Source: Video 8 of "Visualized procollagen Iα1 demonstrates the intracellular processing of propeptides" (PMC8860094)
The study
The authors insert two fluorescent proteins into human type I pre-procollagen α1 and film cultured cells expressing it, to follow how the different parts of the protein are handled, moved and secreted, in fibroblasts and in hepatic stellate cells.

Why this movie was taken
It shows CFSC-2G cells, a hepatic stellate cell clone from a CCl4-induced cirrhotic rat liver that responds to TGF-β, expressing the construct Gr-CC and treated with TGF-β to activate them (Methods: 1 ng/ml for 3 h as needed). A companion movie shows the same cells without TGF-β. In Gr-CC, GFP (green) sits in the repeating structure domain of collagen and mCherry (red) in the C-propeptide; yellow means both signals overlap. Single merged panel with black side margins, Zeiss LSM780 confocal, caption magnification ×10. No clock or scale bar is visible in the frames supplied; the frame interval and total duration are not stated.

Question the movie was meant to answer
In TGF-β-treated stellate cells, where are the green and red signals within each cell, do they coincide or separate, and how do they change over time?

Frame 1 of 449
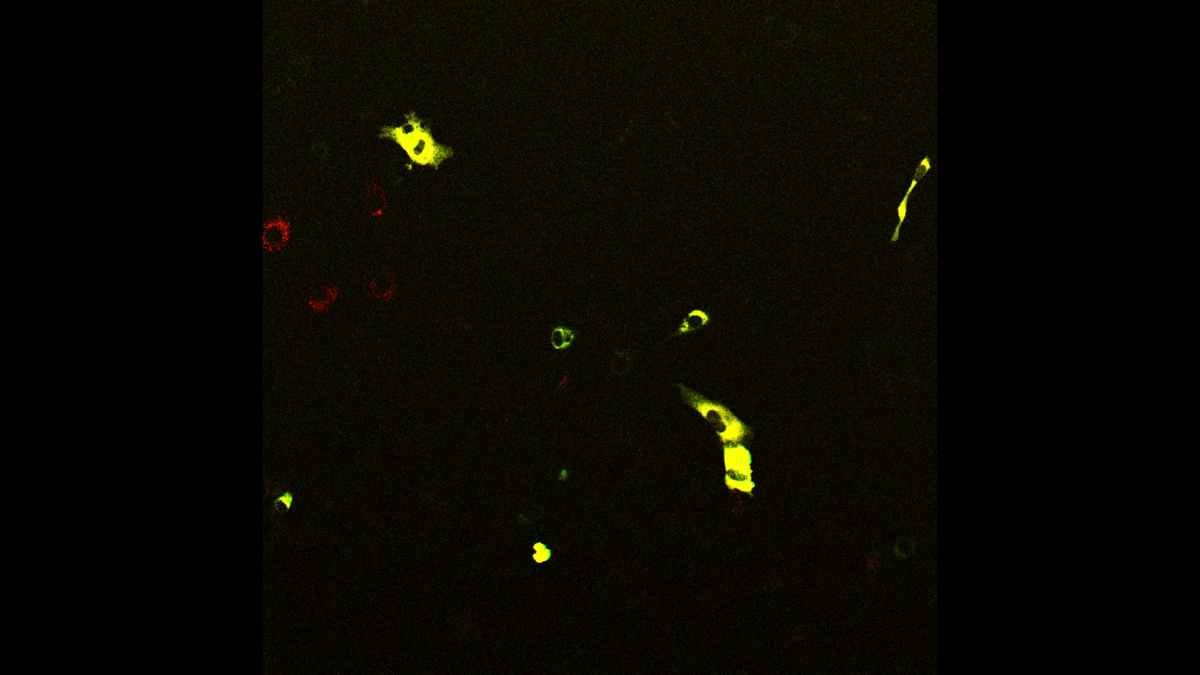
These rat hepatic stellate cells, the liver's main scar-forming lineage, are making a doubly tagged human procollagen α1. Normally the chain enters the rough ER, C-propeptides bring three chains together, the triple helix folds, and procollagen travels through the Golgi to be secreted; C-propeptides are removed around or after secretion. TGF-β is known to drive stellate cells toward a collagen-producing, myofibroblast-like state. With GFP in the repeating domain and mCherry in the C-propeptide, overlap fits intact chains, while divergence could mean cleavage or unequal degradation.

At the start, expression is sparse and very uneven. In the strongest expressers, both tags fill the cytoplasm and spare the nucleus, as expected for a large ER pool, though near-saturated signal could hide partial separation. Some of these cells are spread or spindle-shaped; a compact, very bright one may be rounding up or dying. Smaller cells hold both tags in a perinuclear ring or cap, some GFP-weighted. A separate group carries almost only mCherry, in grainy perinuclear rings, perhaps C-propeptide fragments or lysosomes, where acid dims GFP but spares mCherry; autofluorescence is also possible. So the tags already differ between cells, but one frame cannot show processing, secretion or a TGF-β effect.

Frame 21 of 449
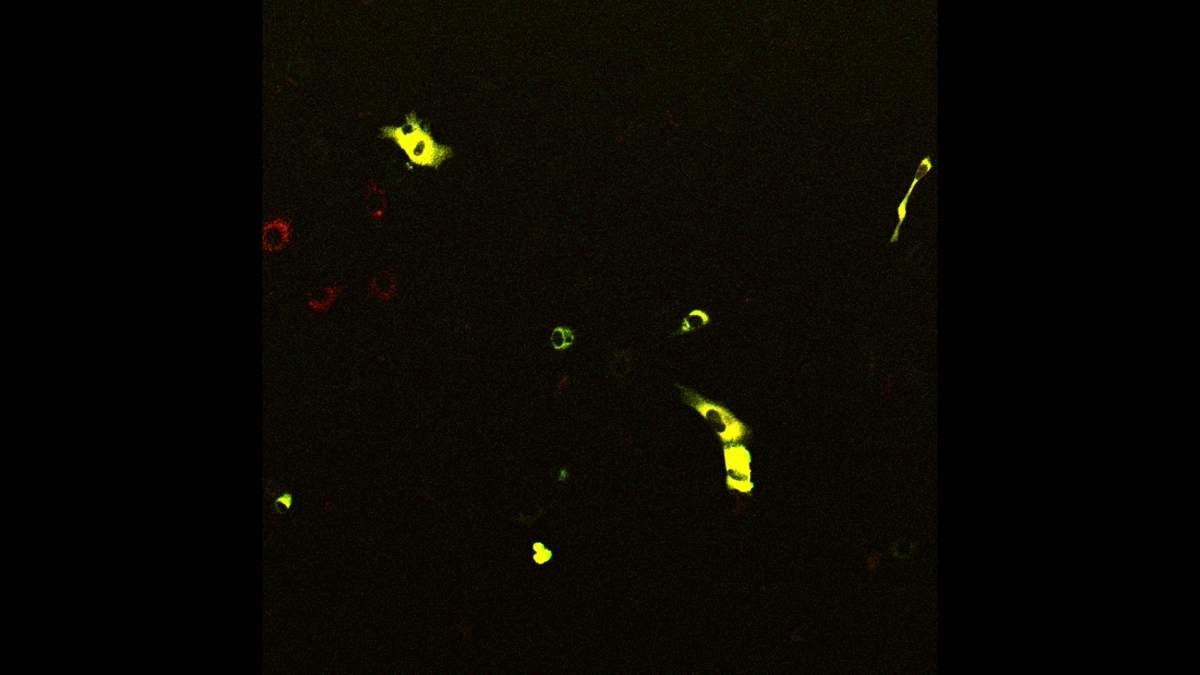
Most of these stellate cells hold their tagged procollagen in a steady distribution: any synthesis, export and degradation now under way is too balanced, slow or small to see at this magnification. The strong expressers keep both tags throughout the cytoplasm around a dark nucleus, and the smaller cells keep their perinuclear rings and caps, with no visible transfer of signal to the surroundings. The mCherry-dominated cells also keep their grainy rings without gaining GFP, so that imbalance is a lasting state, though its cause remains open.

The clearest change is in the compact, very bright cell, whose notched outline becomes distinctly lobed early in the interval and then stays that way. A rounded lobe suggests blebbing, where actomyosin pressure pushes out weakly anchored membrane, and probably fits a stressed or detaching cell better than procollagen secretion. Both tags fill the lobe, but saturation could hide separation. Nothing here yet isolates a TGF-β effect.

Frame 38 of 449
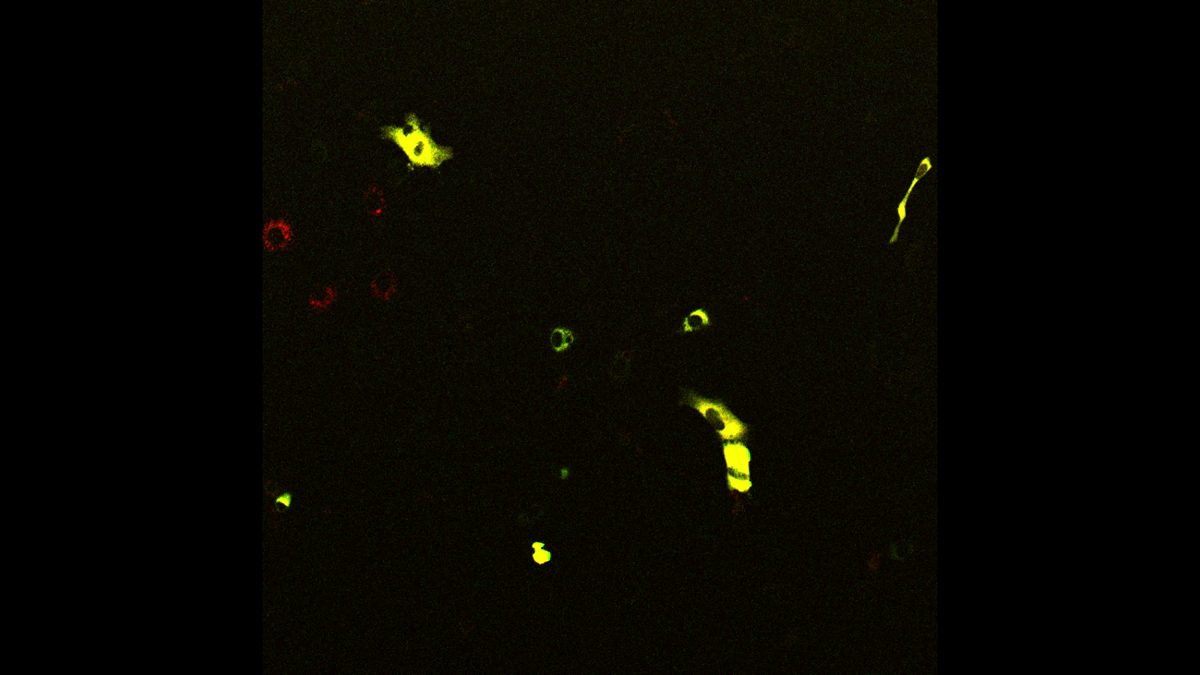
The stellate cells are now mostly changing shape, while their procollagen tags stay together. The spindle-shaped strong expresser draws in the thin end of its tapered process little by little, and a smaller cell nearby loses much of its faint tail. This fits actomyosin contraction with release of adhesions, though several faint cells also dim, so a small focus shift could contribute. Both tags remain in the cell bodies, with no resolvable export.

In the very bright neighbour touching the spindle cell, the dark nuclear zone comes to span the cell as a band, probably because the nucleus or surrounding cytoplasm has shifted. This cell and the compact one carry a GFP-rich rim on the same side. A misaligned channel would shift every cell alike, yet the dimmer cells lack such a one-sided rim, so it is more likely a detector effect at very strong signal than tag separation.

The compact cell's lobe reshapes early from round to a narrower, irregular cap, so it is not as stable as I said; continuing cortical instability is likely. The mCherry-dominated cells still gain no GFP.

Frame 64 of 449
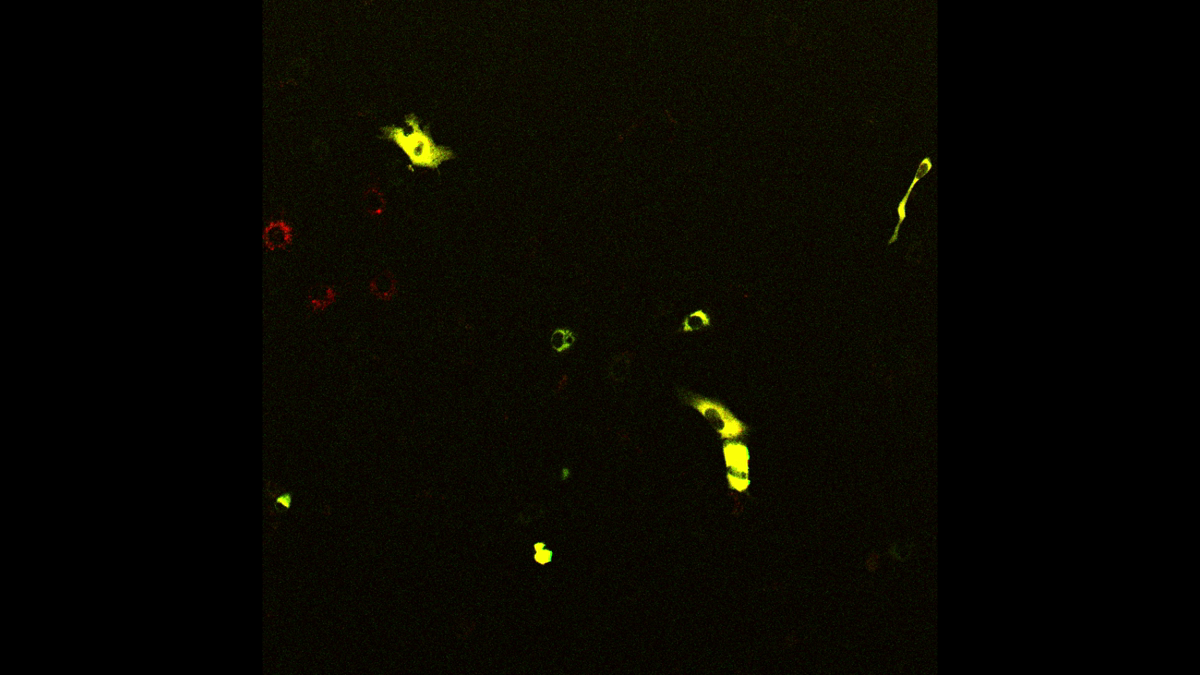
The stellate cells spend this interval remodelling slowly around procollagen pools that stay put, with no resolvable export into the surroundings. The strong expressers keep both tags filling the cytoplasm around dark nuclei, and the mCherry-dominated cells keep their grainy rings without gaining GFP, so nothing yet suggests that one population is turning into the other.

The compact cell changes most: its irregular cap fills out again toward a rounded lobe, while the cell body shifts slightly. That reversal fits a cortex still yielding and recoiling under actomyosin tension, though slow rolling of a loosely attached cell would look similar.

In the smaller GFP-weighted cell, the perinuclear ring thins and opens along its lower side, leaving more signal in the strands beside the nucleus. The ER there is probably being rearranged, but a slight focus change could also produce this. Its two tags do not visibly part, and no TGF-β effect can be isolated.

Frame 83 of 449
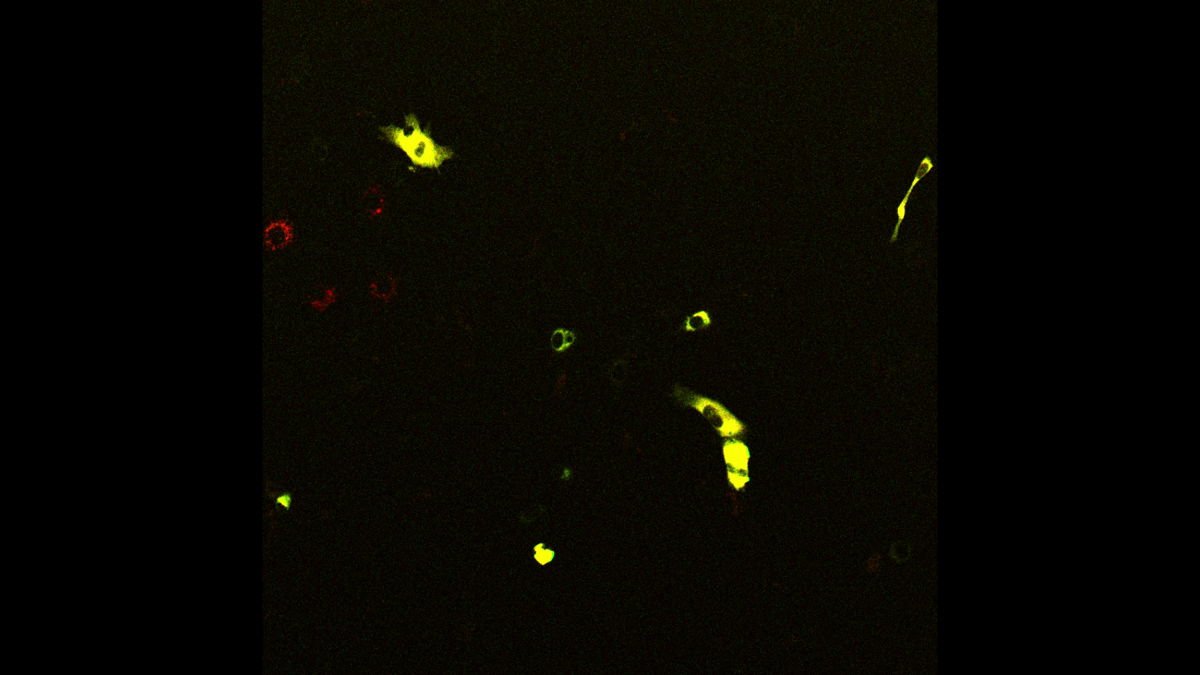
The stellate cells keep reshaping around procollagen that stays inside them, and several earlier changes now reverse. The compact cell loses its distinct lobe: the cap keeps its neck at first, then broadens into the body at the very end as the notch beneath it shrinks. That fits a bleb being drawn back by a rebuilt actin cortex, although rolling is still possible, and it argues against simple progressive fragmentation.

The GFP-weighted cell closes its perinuclear ring again, beside a smaller dark space that could be a vacuole. The earlier opening was therefore reversible, through ER movement or focus, rather than loss of procollagen.

The spindle cell's faint process lengthens and widens, so its retraction was not one-way. Its very bright neighbour draws the corner of its free end in to a point, as a trailing edge does when its adhesions let go. The dark band there narrows and becomes partly bridged by tagged cytoplasm, which suggests the nucleus or cytoplasm is shifting again.

The mCherry-dominated cells rearrange their grains without gaining GFP. Neither tag visibly leaves or separates within a cell.

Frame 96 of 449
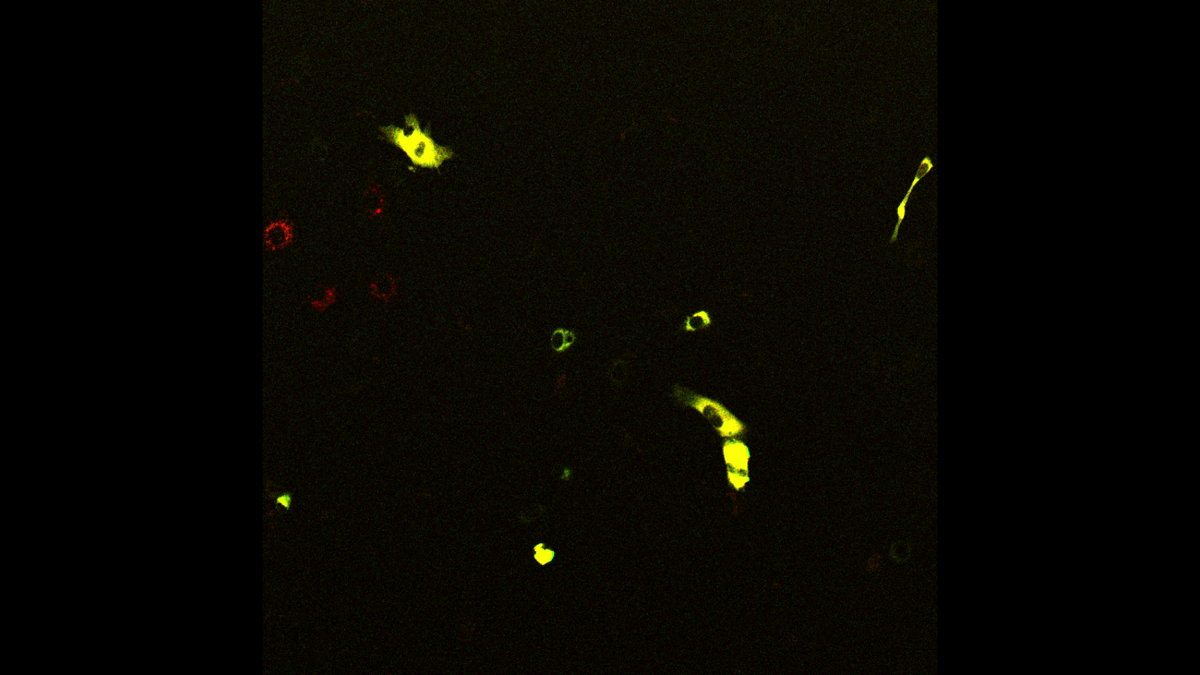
The stellate cells show nothing new here, because no new image of them was recorded: every cell keeps the same outline, and even the random grain of the background repeats exactly. The interval therefore cannot say that the cells have gone quiet. Strong expressers still show both tags throughout the cytoplasm, the mCherry-dominated cells their grainy rings without GFP, and the GFP-weighted cell its closed ring beside the smaller dark space, but these are repeats of what was already seen.

The same holding explains why unrelated cells across the field change at the same moment, in steps. Only the order of the recorded images carries timing, and whatever a cell does between two of them, including procollagen synthesis, secretion or degradation, goes unseen.

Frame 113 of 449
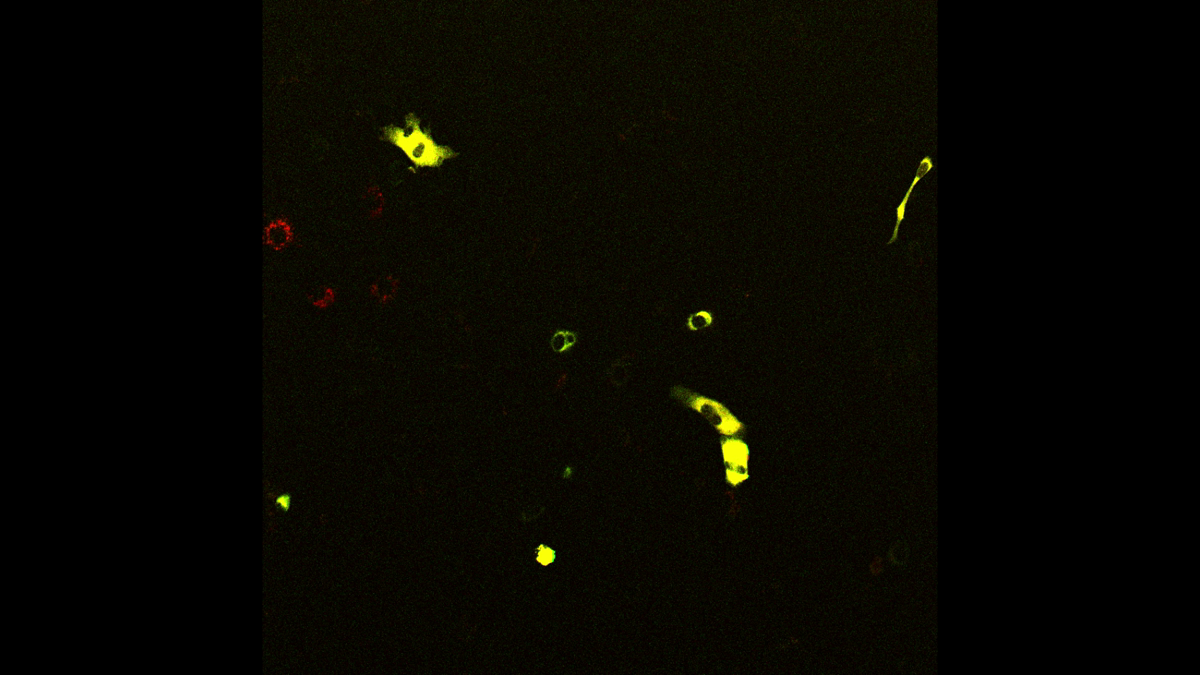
The stellate cells keep reshaping, still with no resolvable release of procollagen. The compact cell's deep notch largely closes, and the cap merges into a rounder body with a finely ragged edge on one side. This continues the lobe loss and fits cortical contraction drawing the bleb in, but rounding before detachment or death, or rolling, would look similar.

The very bright cell touching the spindle cell pulls its pointed free end inward by about a tenth of its length, probably by contraction as rear adhesions release. A faint, almost purely mCherry strand that lay against that end does not keep pace, and a gap opens. It could be a process of another mCherry-dominated cell or material left behind; its origin is unknown. Inside the bright cell, tagged cytoplasm crosses the dark band more fully, leaving two dark pockets, perhaps a nucleus beside a vacuole.

The spindle cell's outer process broadens further. The smaller cell nearby has now withdrawn its tail and ends rounder, with a more even ring around its nucleus. One mCherry-dominated cell loses its brightest grain, as a vesicle leaving focus or dispersing would do, and no GFP appears there.

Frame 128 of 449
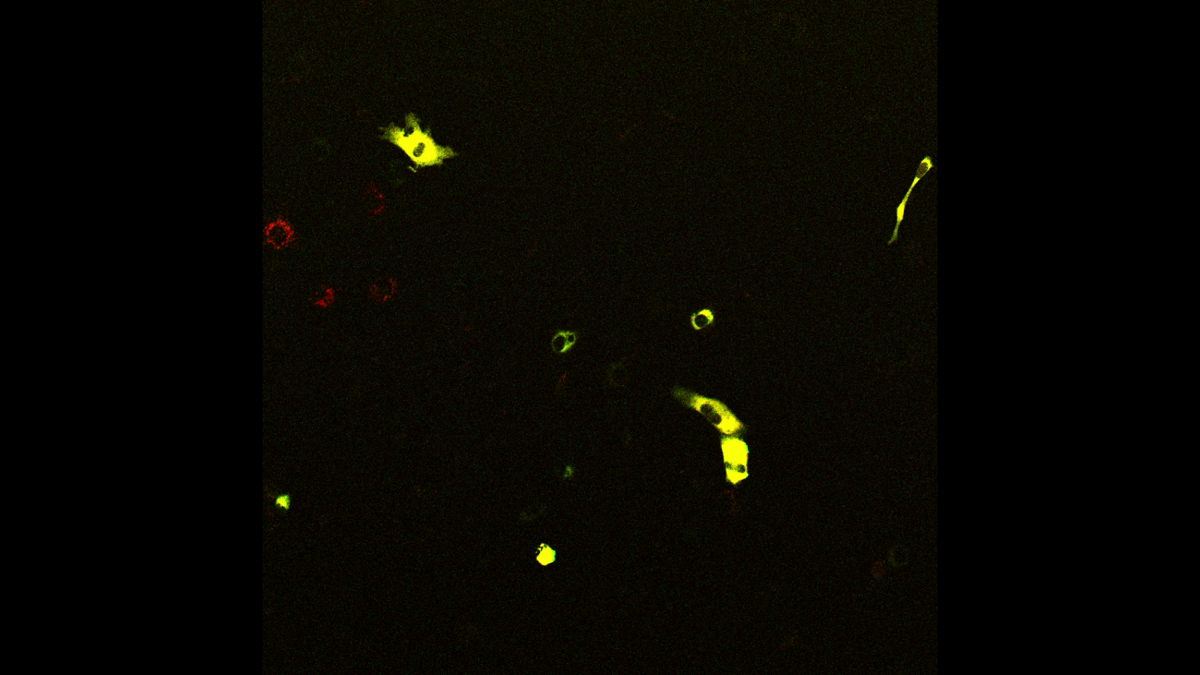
The stellate cells reshape slightly around retained procollagen, all in the single new image that arrives at the end of the interval.

The compact cell's ragged edge now holds several tiny dark gaps, which fits small blebs or vacuoles at a stressed cortex, though death is not established. The small cell with a bright ring shifts away from the side where its tail was and becomes more compact around its nucleus, as a cell does when it draws up its rear. The very bright neighbour of the spindle cell likewise pulls its free end in a little further and keeps both dark pockets in its band.

The GFP-weighted cell keeps both dark spaces while tagged material thickens beside them, consistent with ER rearrangement or slight refocusing. That the smaller space survives from one recorded image to the next makes it more likely a lasting structure, such as a vacuole or nuclear lobe, than a momentary gap in the ER.

The mCherry-dominated cells redistribute their grains, as moving vesicles would, without gaining GFP. Strong expressers retain both tags, with no visible export.

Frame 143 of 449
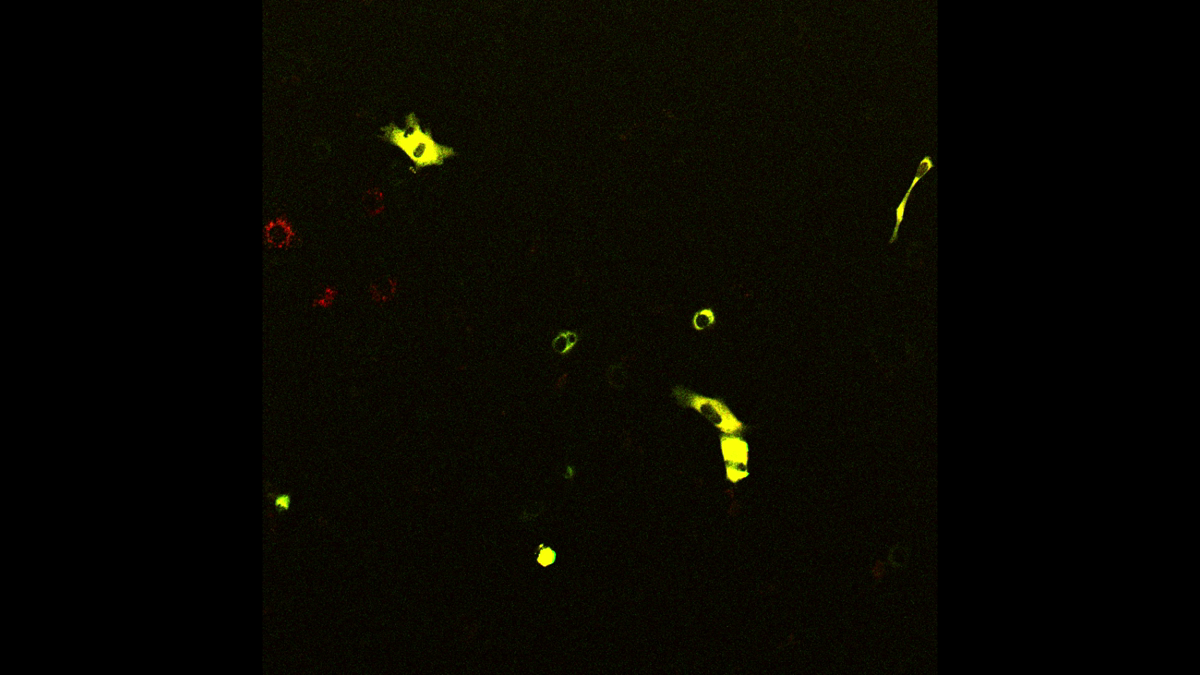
The stellate cells keep adjusting their shape while their procollagen stays inside. The compact cell smooths most of its surface: the dark gaps along its ragged edge shrink and largely disappear, leaving a rounder body with a small tip. That suits small blebs or vacuoles being resorbed as the cortex contracts, and it argues against steady fragmentation, though rounding before detachment remains possible. All changes arrive together in one new image at the end of the interval.

The very bright neighbour of the spindle cell draws its free end in slightly again. Its two dark pockets and the tagged cytoplasm between them persist, so they are lasting compartments, such as a nucleus and a vacuole or two nuclear lobes, rather than a passing fold. A short tagged strand beside the large spread cell bends and thins, perhaps a fine process retracting or leaving focus; this is not clear secretion.

The small ring cell becomes rounder, and the GFP-weighted cell keeps both dark spaces. The mCherry-dominated cells shuffle their grains, as vesicles would, still without gaining GFP.

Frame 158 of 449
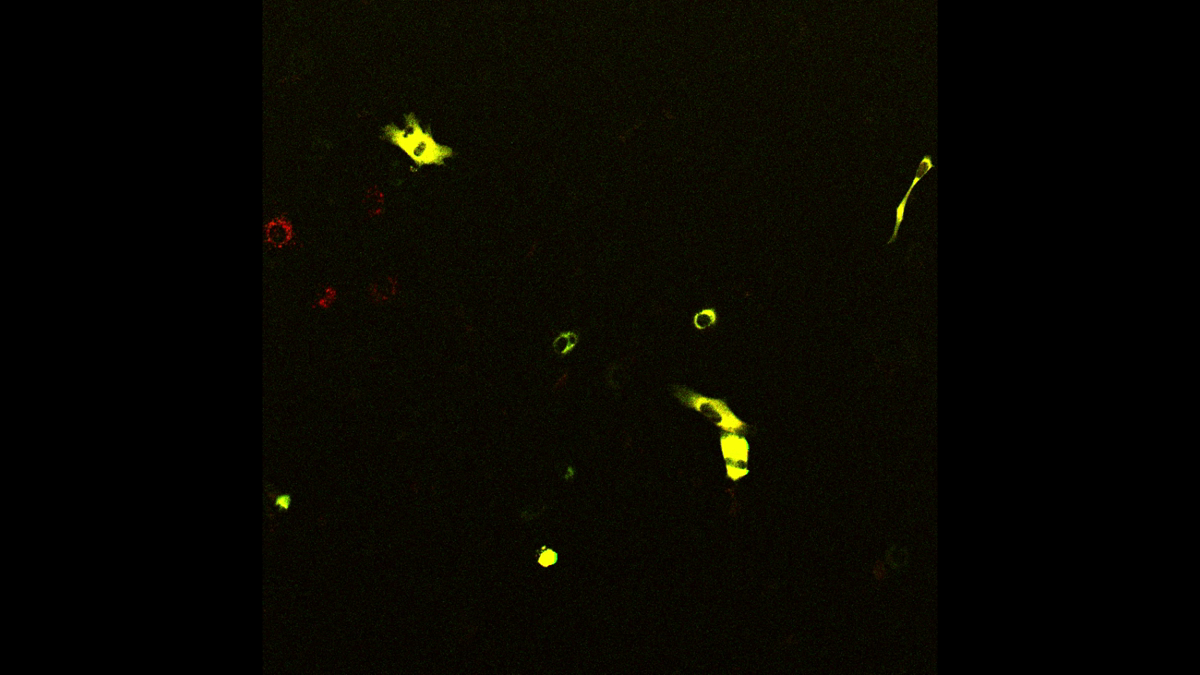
The stellate cells make one small collective adjustment at the end of the interval, with no visible release or separation of the procollagen tags. The spindle cell pushes a faint, rounded veil past its contact with the very bright neighbour. A thin actin-driven protrusion would look like this, and it carries little procollagen because the ER barely enters it. The neighbour's free end draws in further, and the mCherry strand it has left behind now lies apart from it as two clumps.

The compact cell keeps its rounded body, while tagged material at its former tip now looks like small dots beside it. These could be remnants of a bleb being drawn in, or fragments shed by a stressed cell. That weakens my reading of simple smoothing, but does not establish death.

In the small ring cell, procollagen is heavier on one flank and thinner on the opposite side of the nucleus, so its ER is probably shifting. The GFP-weighted cell's ring thins and partly breaks, as it did before it re-closed, which favours reversible ER movement or focus change over loss of collagen.

The mCherry-dominated cells redistribute their grains without gaining GFP.

